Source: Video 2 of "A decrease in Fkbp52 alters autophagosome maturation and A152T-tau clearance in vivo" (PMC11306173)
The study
The authors made a CRISPR/Cas9 loss-of-function mutant of fkbp4, the zebrafish gene encoding Fkbp52, and use live embryos to test whether Fkbp52 has a role in the autophagy-lysosomal pathway in neurons, including vesicle transport along axons.

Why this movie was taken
It is the heterozygous (fkbp4+/-) example in a set that also has a wild-type and a homozygous mutant embryo. One-cell embryos were injected with pT2-HuC:Lamp1-mEGFP, so neurons make Lamp1 fused to GFP (green), a marker of endolysosomal vesicles (lysosomes, late endosomes, autolysosomes). Anaesthetised embryo in agarose, 48 h post fertilisation, axons of the spinal cord; single-panel confocal view, 40x objective with 3x zoom. Lateral view, anterior left, dorsal up. One frame every 0.65 s, about 40 s in total (60 frames). No clock or scale bar is visible in the frames checked. The authors' white arrows and red arrowheads may mark individual vesicles in some frames.

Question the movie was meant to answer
Do Lamp1-positive vesicles move along the axons of an fkbp4+/- embryo, in which direction, and how fast?

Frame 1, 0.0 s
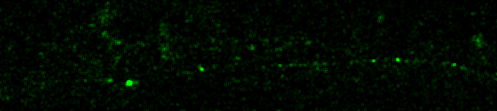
Spinal neurons in this fkbp4+/- embryo are carrying Lamp1-mEGFP on endolysosomal membranes, and the frame catches these organelles spaced out along what is probably one thin axon, or a few, running along the body axis. About five distinct Lamp1 puncta lie close to a shared line, joined posteriorly by a faint beaded trace that may be dimmer vesicles or Lamp1 in the axon membrane. The brightest, toward the anterior, could be a large autolysosome or several organelles clustered below the resolution limit. Dim, diffuse patches, mostly more dorsal, may be other labelled processes or somata out of focus. Injection gives mosaic expression, so unlabelled axons surely surround these.

In axons generally, microtubules point their plus ends away from the soma; kinesins carry endolysosomes outward, and dynein-dynactin brings maturing ones back toward the soma, where much of the degradation occurs. In other work, Fkbp52 binds dynein, Hsp90 and tau, so its loss could plausibly alter this traffic. Here one fkbp4 copy remains, testing whether that is enough.

A single frame cannot separate moving from parked vesicles. With no soma identified, travel can be read as anterior or posterior, but not yet as retrograde or anterograde.

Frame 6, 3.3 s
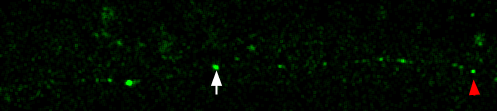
Lamp1-positive endolysosomes are moving in both directions along these fkbp4+/- axons, so motor-driven transport is running with one intact copy. The vesicle at the white arrow advances posteriorly in two short steps, separated by a near-standstill of about 2 s. The vesicle at the red arrowhead enters from the posterior edge, creeps at first, then speeds up anteriorly, covering more distance in each interval. The brightest Lamp1 body stays put, which rules out embryo drift as the cause and suggests it is parked or tethered.

The authors' legend calls the white-arrow vesicle anterograde and the red-arrowhead vesicle retrograde. That makes posterior travel outward, probably on kinesin, and anterior travel inward, probably on dynein; no soma is in view, so the assignment rests on their reading. In other neurons, kinesin and dynein often sit on the same endolysosome, and pauses or changes of pace reflect shifting motor engagement, local obstacles or tethering. Either could explain the stepping here. Without a scale bar, speeds are only relative. The dimmer mid-axon puncta change too ambiguously to track reliably.

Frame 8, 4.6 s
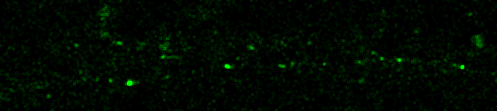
The white-arrow endolysosome has switched from stepping to a sustained posterior run, covering similar distances in both intervals, so its posterior-directed motors are probably staying engaged. The red-arrowhead vesicle does the opposite: it makes one long anterior jump, then slows to about a third of that distance in the next interval. Over the full 1.3 s the two travel roughly equal distances, so this fkbp4+/- embryo shows no obvious directional speed bias in this one pair.

The slowing vesicle has drawn close to a dim Lamp1 trace that was already there ahead of it. A resident organelle could be crowding the axon or briefly contacting the vesicle, though a chance motor pause fits equally well and no fusion is resolved.

The brightest body still holds its place, as do several fainter puncta, so mobile and parked endolysosomes coexist. A bright punctum in the posterior beaded stretch shifts slightly anteriorly and stops, too little to call directed transport.

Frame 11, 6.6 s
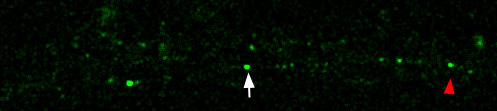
Both marked endolysosomes are now in sustained runs in opposite directions, so transport in this fkbp4+/- embryo can hold one direction for about 2 s without a visible pause. The white-arrow vesicle keeps moving posteriorly, its steps shortening only slightly, while the red-arrowhead vesicle moves anteriorly in small, nearly equal steps. The posterior-moving one covers roughly 1.6 times the distance, so the earlier parity depended on the other's brief fast jump. One pair cannot show a general directional bias.

The anterior-moving vesicle has passed the site of the dim Lamp1 trace without stopping, and its slower pace persists beyond it. That weakens the idea of local crowding and favours a slower motor state, perhaps fewer engaged motors or opposing kinesin-dynein drag.

A fainter punctum appears behind it and is farther anterior one frame later, possibly a second vesicle on the same route, though two sightings are thin evidence. The brightest body and two posterior puncta remain parked.

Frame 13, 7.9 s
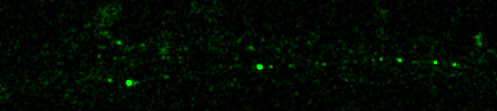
Anterior-directed transport in this fkbp4+/- embryo now seems to involve more than one endolysosome. The faint punctum trailing the vesicle formerly marked by the red arrowhead turns up farther anterior on the same path and ends brighter, supporting the earlier guess of a second cargo. A neighbouring spot midway through leaves its exact track uncertain.

The leading vesicle speeds up anteriorly while the formerly white-arrowed one shortens its posterior steps, so the anterior-moving vesicle now covers slightly more ground. This reversal of the earlier difference suggests that each vesicle's pace fluctuates, probably with motor engagement or load, rather than one direction being consistently faster.

A dim Lamp1 punctum just ahead of the posterior-moving vesicle probably steps anteriorly, narrowing the gap between them. If so, opposing cargoes share one axon or tightly bundled neighbours; no contact has occurred. The brightest body and two posterior puncta stay parked while traffic continues.

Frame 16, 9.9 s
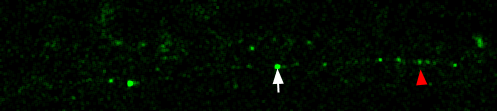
Both directions of endolysosome transport in this fkbp4+/- embryo lose pace at the end of the interval. The white-arrow vesicle takes two even posterior steps, then one about half as long as it draws near a dim Lamp1 punctum that was parked ahead of it. The vesicle now at the red arrowhead is the earlier leader, followed without a break: it moves anteriorly, slows and stops well short of the next parked Lamp1 punctum. Brief motor disengagement or local obstruction could explain either change, and one frame interval cannot yet show whether these are true pauses.

The trailing cargo clears the parked posterior spot and closes on the stalled leader from behind, strengthening the case for successive anterior-moving cargoes on one route. The neighbouring puncta remain distinct, so no fusion is evident.

The faint punctum ahead of the white-arrow vesicle disappears and one appears behind it, then steps farther anterior. Opposing cargoes have probably passed, implying separate microtubule tracks or neighbouring axons, although the signal is dim.

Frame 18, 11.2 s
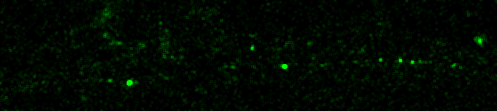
The posterior-moving endolysosome (marked by the white arrow at 9.9 s) is winding down: it takes two small, nearly equal posterior steps, each about half its earlier stride. They bring it over a spot where a dim Lamp1 punctum had been parked. Extra drag, partial motor opposition or contact with that organelle would all slow it, and two steps cannot say whether it will keep going.

The anterior-moving vesicle formerly at the red arrowhead was briefly stalled. It barely moves in the first interval, then resumes anteriorly with a step several times longer, while staying separate from the parked punctum ahead. The vesicle just behind it also waits and then advances by almost the same distance, keeping its spacing. Such a shared pause could reflect a local obstruction clearing, or coincident motor re-engagement. The parked punctum brightens without a vesicle reaching it, so this is probably flicker and no fusion is indicated.

The brightest Lamp1 body remains parked, so these movements still reflect vesicle transport rather than embryo drift.

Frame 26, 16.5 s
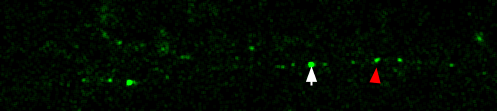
Both marked endolysosomes in this fkbp4+/- axon bundle go from halting to running again, so pauses are reversible here with one intact copy. The white-arrow vesicle stands nearly still for about 2 s, then gains pace and holds a posterior run to 16.5 s. It halts over the site of a parked Lamp1 punctum, and one is seen there again once it moves off. Contact or tethering there could have held it, but it passes another dim resident without slowing, so an independent motor pause remains possible.

A posterior punctum moves anteriorly into a parked one, the pair looks elongated for roughly a second, and separate puncta then emerge: one stays while another, with the red arrowhead, runs anteriorly. That argues against lasting fusion. A fainter, faster cargo emerges ahead of it and passes the next dim resident, which stays in place.

Once running, the two marked vesicles cover ground at similar average rates. On a parallel route just dorsal, a dim elongated Lamp1 structure begins to creep posteriorly, so outward traffic is not confined to the one large vesicle.

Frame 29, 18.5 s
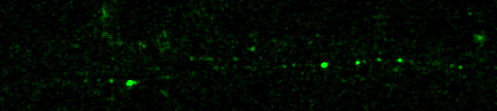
Endolysosomes in this fkbp4+/- axon bundle are now on a converging course, and both directions keep running without a pause. The white-arrow vesicle advances posteriorly in short steps, ending over another dim parked punctum, while the vesicle at the red arrowhead covers about 1.5 times that distance anteriorly. The earlier parity has therefore gone, though one pair still cannot show a bias.

A fainter punctum ahead of it moves anteriorly faster still for two intervals and is last seen close to the posterior-moving vesicle. It is then no longer separate, as expected if the two overlap in passing; docking or fusion is possible but unresolved. Opposing cargoes meeting so closely suggests shared or adjacent tracks.

The red-arrowhead vesicle leaves the dim parked punctum behind, in place, so it passed this resident without lasting fusion.

Farther posterior, a faint punctum probably travels anteriorly in even steps, another inbound cargo on this route. The brightest body stays parked.

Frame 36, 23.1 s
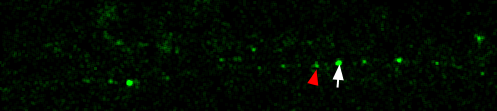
The two marked endolysosomes in this fkbp4+/- embryo meet and pass, so opposing cargoes can share a narrow route without lasting fusion. The white-arrow vesicle almost halts for over 2 s. The red-arrowhead vesicle approaches in bursts with a brief pause, touches its posterior side, and emerges anteriorly within about one frame, probably the same vesicle. It looks dimmer afterwards; a focus change or partial membrane exchange could explain that, and this imaging cannot tell them apart.

The halt begins before that meeting, while the white-arrow vesicle sits over a dim parked punctum, as its previous halt did. Snagging on a resident organelle is therefore possible, alongside an independent motor pause; the approaching cargo did not cause it. It regains pace as the two cross. The anterior-moving vesicle travels nearly three times farther over the interval, largely because its partner paused.

The earlier faint punctum reappears anterior of the white-arrow vesicle and runs on, supporting passing rather than docking. The dim parked punctum farther posterior leaves anteriorly late in the interval, so it was a paused cargo, while its brighter posterior neighbour stays put. Just dorsal, the elongated Lamp1 structure advances steadily in the posterior direction.

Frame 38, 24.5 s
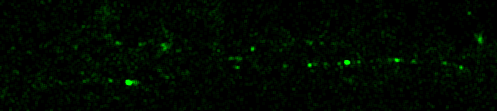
After the two marked endolysosomes crossed in this fkbp4+/- axon bundle, their behaviour has swapped. The posterior-moving vesicle (white arrow at 23.1 s) accelerates, its second step nearly double its first. The anterior-moving one (red arrowhead) makes one clear step, then almost stops with no bright organelle in contact, which favours a motor pause over a collision. It also brightens again within one frame, so its dimming at the crossing was probably focus or flicker, weakening my suggestion of membrane exchange.

Two fainter Lamp1 puncta, one near the posterior edge and one well anterior of the marked pair, run anteriorly in steps of almost equal length, each at least twice the posterior-moving vesicle's pace. That hints that anterior runs can be faster here, perhaps because smaller cargoes meet less drag, but the sample is small. The dim cargo that had left its posterior parked site slows as it nears the posterior-moving vesicle and is still separate on its posterior side. The brightest body and the posterior resident stay parked.

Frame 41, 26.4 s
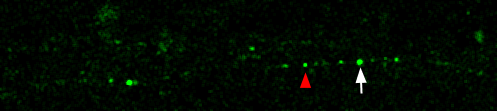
The posterior-moving endolysosome is now the faster of the marked pair, the reverse of their crossing, so pace in this fkbp4+/- bundle varies strongly within single vesicles and is not set by direction alone. Both hesitate first: the white-arrow vesicle barely advances, interrupting the acceleration in my last note, and the red-arrowhead one stands still. Both then resume their original directions, and overall the posterior-moving one travels nearly three times farther.

The dim cargo that was on the posterior side of the white-arrow vesicle passes it. It becomes indistinct for one frame, then appears on the anterior side and moves away. The hesitation coincides with this overlap, so brief crowding is possible, but the distant partner paused too, which weakens that idea.

Near the posterior edge, the fast cargo makes two long anterior steps, overlaps a parked punctum there, and is then only faintly visible beyond it. The brightest body and posterior resident remain parked.

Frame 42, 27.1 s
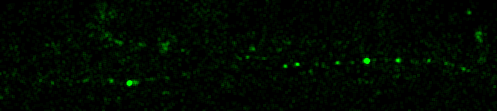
Both previously marked endolysosomes in this fkbp4+/- bundle keep running in their original directions. The one at the red arrowhead at 26.4 s moves anteriorly about as far as the white-arrow one moves posteriorly. The posterior-moving vesicle's advantage in my last note was therefore short-lived, as expected if each cargo's pace follows its own changing motor engagement.

The anterior-moving vesicle closes in on a fainter Lamp1 punctum ahead that holds its position. The two remain separate, so there is no contact or fusion yet. The dim cargo that passed the posterior-moving vesicle now takes only a short anterior step, so any brake on it persists after the pair separated, favouring a slower motor state over crowding.

A second faint punctum appears between that cargo and the posterior-moving vesicle; a single sighting gives it no direction. Posterior of the parked resident, a compact punctum appears about one long step anterior of where the fast edge cargo was last faintly seen, so it is probably that cargo still running. The brightest body and posterior resident stay parked.

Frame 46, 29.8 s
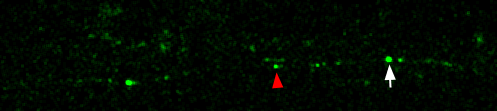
Both marked endolysosomes in this fkbp4+/- bundle settle into sustained, pause-free runs of nearly equal total distance, so pace is again matched between directions. The white-arrow vesicle takes even posterior steps toward the parked posterior resident. Its pace eases only slightly as it approaches, and the two remain separate, so the resident has not yet obstructed it.

The red-arrowhead vesicle reaches the fainter punctum that was holding position ahead of it, and the pair moves on anteriorly as one body with little loss of pace. No separate organelle remains at the old site, and a weak shoulder trails the vesicle at the end. The resident is probably being carried along, docked or simply overlapping; without a clear rise in Lamp1 signal, fusion cannot be claimed. Just dorsal, the dim elongated Lamp1 structure slides past in the posterior direction and the two stay distinct, as expected for separate axons or tracks.

Between the marked pair, the slow dim cargo resumes anterior travel after nearly pausing, while another faint punctum behind it holds its place. That supports a reversible motor slowdown. The brightest anterior body stays parked.

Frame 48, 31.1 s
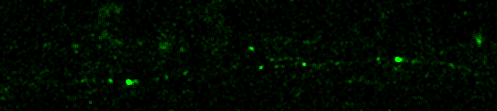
The posterior-moving endolysosome (white arrow at 29.8 s) reaches the parked posterior resident in this fkbp4+/- bundle. It closes in with two steady steps, so the resident has not slowed its approach. The pair ends as one elongated Lamp1 body, which means contact or overlap below the resolution limit; docking, the start of fusion and simple passing all remain possible.

A small Lamp1 punctum appears on the anterior side of the posterior-moving vesicle and is clearly farther anterior one frame later. The fast cargo from the posterior edge was due to arrive here at its earlier pace, so this is probably that cargo emerging after passing the resident and the large vesicle.

The red-arrowhead vesicle keeps running anteriorly, covering about 1.5 times its counterpart's distance. It leaves a dim punctum behind, a short way anterior of where the resident it met had been parked. That fits a resident briefly dragged along and then released, rather than fusion. The slow dim cargo following it now runs anteriorly at almost the same pace, strengthening the evidence that its slowdown was reversible. The brightest anterior body stays put, so this is transport rather than drift.

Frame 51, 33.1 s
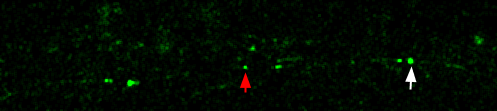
The posterior-moving endolysosome passes through its encounter with the parked resident, so their contact in this fkbp4+/- bundle was transient overlap rather than lasting fusion. The pair merges into one round Lamp1 body, stretches posteriorly, then splits: a smaller punctum stays at the resident's site while the larger, at the white arrow, moves on. An exchange of identities or brief membrane contact cannot be excluded. It nearly stalls while merged, and its steps then lengthen as it clears the resident. This is its third slowdown over a parked Lamp1 organelle, consistent with crowding or brief tethering. However, the distant red-arrowhead vesicle also nearly pauses and then accelerates anteriorly, so independent motor changes fit too. The red-arrowhead vesicle travels about a third farther.

The cargo behind the red-arrowhead vesicle runs anteriorly in even steps, nearly twice as fast as its leader, until it reaches the dim punctum the leader left behind and looks elongated there. The small cargo that emerged beside the posterior pair keeps moving anteriorly but slows, as an opposing cargo should rather than a stationary fragment. Just dorsal, the elongated posterior-moving structure now shows a brighter trailing end. The brightest anterior body stays parked.

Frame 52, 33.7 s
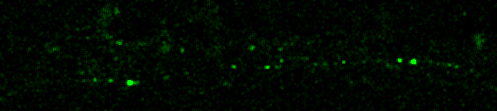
Anterior-directed traffic dominates this interval in the fkbp4+/- bundle. The vesicle marked by the red arrowhead at 33.1 s takes a long anterior step, and the cargo behind it advances nearly as far. That follower leaves a dim Lamp1 signal where it had looked elongated, so it probably passed a resident organelle rather than docking with it. The similar steps keep their spacing nearly constant, which could mean similar motor states on one route, though one interval cannot exclude coincidence.

Just anterior of the brightest body, two close puncta separate: one holds its place while the other moves on about as far as the marked vesicle. A faint cargo had been running anteriorly toward the brightest body in steps of this length, so this is probably the same cargo after passing two parked organelles. The small cargo that emerged beside the posterior pair also continues anteriorly.

On the dorsal route, a compact punctum separates from the trailing end of the elongated structure, either as two cargoes parting or as a tubule pinching off.

The posterior-moving vesicle manages only about a quarter of the marked anterior step, although it has already separated from the resident. That weakens relief from crowding as the reason for its earlier acceleration and favours fluctuating motor engagement.

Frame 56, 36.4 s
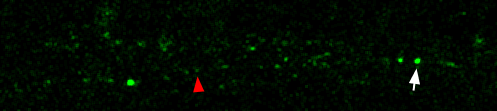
Anterior-directed transport in this fkbp4+/- bundle holds a steady, pause-free run while the posterior-moving vesicle winds down to a near stop. The white-arrow vesicle takes progressively shorter steps, ending almost still. It has clear space between it and the resident, so motor disengagement or tethering is likelier than contact with that organelle.

The red-arrowhead vesicle travels about nine times farther, its steps shortening only slightly. Its follower matches it at first and then gains on it, so the constant spacing in my last note did not last, as expected if each cargo carries its own motors. The faint cargo that passed the brightest body runs on anteriorly somewhat faster still. The small cargo near mid-axon keeps a similar pace until dim neighbouring signal hides it. Four similar paces suggest a common anterior motor state, but one large posterior-moving vesicle is too few for a directional comparison.

On the dorsal route, the elongated structure continues posteriorly and bends away dorsally, while the punctum it left behind nearly stops. The two were therefore separable, and this path diverges from the main one.

The red-arrowhead vesicle dims as it moves slightly ventrally, probably leaving focus. The brightest body and posterior resident stay parked.

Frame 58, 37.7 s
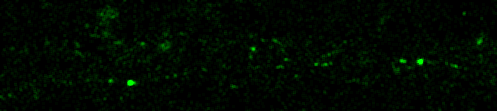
Anterior transport in this fkbp4+/- bundle is still running while the large posterior-moving endolysosome (white arrow at 36.4 s) stays in its near stop. The vesicle marked by the red arrowhead at 36.4 s takes two nearly equal anterior steps, about eight times the other's total movement. It brightens for one frame as it coincides with a dim parked punctum on its path, then dims again as the two separate and the punctum stays behind. It therefore passes this organelle without slowing or lasting fusion. A faint punctum behind it, probably the follower, advances almost as far, so its earlier gain on the leader has ended.

The posterior resident shifts posteriorly by nearly the same tiny amount as the white-arrow vesicle, so the movement may be slight local axon motion rather than motor-driven transport. That favours a true pause. The resident also turns from round to elongated for two frames, perhaps two close organelles or a cargo overlapping it; neither fission nor fusion is resolved.

Dorsally, the elongated structure slides on posteriorly beyond its stalled punctum. The brightest body and the small punctum just anterior to it remain parked.

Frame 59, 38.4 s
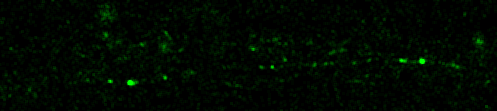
Anterior-directed transport continues in this fkbp4+/- bundle while the large posterior-moving endolysosome (white arrow at 36.4 s) remains in its near stop. The cargo last marked by the red arrowhead takes another step of the same length and now coincides with a dim punctum parked just posterior to the brightest body, so the two appear as one bright spot. Whether it will pass, as it passed the previous resident, one interval cannot show.

At mid-axon, a Lamp1 signal that was dim and elongated becomes one compact, brighter punctum slightly farther anterior. This is where the small anterior-moving cargo was due at its steady pace, so it has probably reached a parked punctum there and moved on. The resident is no longer seen separately, and it may be hidden, dimmed or carried along.

The large vesicle edges posteriorly by barely its own flicker, while the posterior resident shows no clear matching shift. That weakens my suggestion of shared local axon motion, without showing that transport has resumed. The resident still looks elongated, so two close organelles remain possible.

Several mid-axon puncta hold position, as does the brightest body, so parked and mobile endolysosomes still coexist within one stretch of axon.

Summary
Spinal axons in this fkbp4+/- embryo carry Lamp1-positive endolysosomes both ways along a narrow route, among others that stay parked. In axons generally, kinesins drive outward and dynein-dynactin inward transport along microtubules; these motors are inferred here, not seen. From the start, a vesicle that becomes large and bright moves posteriorly while a series of smaller or dimmer ones moves anteriorly. Runs, slowdowns and stops alternate. The large vesicle nearly halts at about 11–13 s and 19–21 s and slows at about 32 s, each time over a dim or bright parked Lamp1 organelle, though it passes other residents without slowing. At about 23 s the two marked vesicles meet and pass. Around 31–33 s the large vesicle overlaps the posterior resident, separates and moves on, then winds down to a near stop while anterior traffic continues. From about 16 s, a dim elongated Lamp1 structure also travels posteriorly on a parallel route just dorsal, and faint cargoes creep posteriorly on a ventral one, so several axons are in view. The brightest anterior body never moves, so this is transport, not embryo drift.

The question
Largely answered for direction, partly for speed. Lamp1 vesicles clearly move in both directions with one intact fkbp4 copy. The authors' legend calls the white-arrow (posterior-moving) vesicle anterograde and the red-arrowhead (anterior-moving) ones retrograde; no soma is visible to check this. Without a scale bar, speed is only relative. The large vesicle averages about 1.2% of the field length per second over the movie, pauses included, and about 2% in its best run. Several small anterior-moving cargoes sustain about 3%, some for 10 s or more, while the marked anterior-moving vesicle averages about 1.5% in mid-movie. If the field is roughly 70–100 µm (a guess from the optics), these are about 0.8–1.2, 1.4–2, 2–3 and 1–1.5 µm/s. In mouse cortical axons LAMP1 organelles average 2.37 µm/s anterograde and 1.48 µm/s retrograde (PMC9718525). Pace thus varies with each vesicle's state, and the fastest sustained runs here are anterior; with so few outward cargoes this is not a proven directional bias. Arrowheads pass between vesicles. The companion wild-type and homozygous movies also show traffic both ways, but one embryo each cannot test a genotype effect.

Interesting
First, endolysosomes pass opposing or parked ones without lasting fusion. At about 29–31 s an anterior-moving vesicle seems to carry a resident a short way and leave it behind. Passing is fairly certain; transient docking is a guess, and a shared axon is not established. Single-cell labelling with a membrane marker, plus photoconvertible Lamp1, would test shared tracks and membrane exchange.

Second, the large vesicle's stops fall on residents at three sites, yet small anterior-moving cargoes often pass residents at full pace. Bulky cargo may snag more easily in a thin axon, but there are enough residents for chance coincidence. Tracking many vesicles by size against parked sites would test this.

Third, the elongated dorsal structure, about 4% of the field long, could be a tubular endolysosome or a tight train of vesicles. At about 33.7 s a compact punctum separates from its trailing end and nearly stops while the rest moves on. Autolysosomes can extend tubules in other cells (PMC6697732), so tubule fission is possible, but two cargoes parting fits equally. Higher-resolution imaging with a content marker would decide.

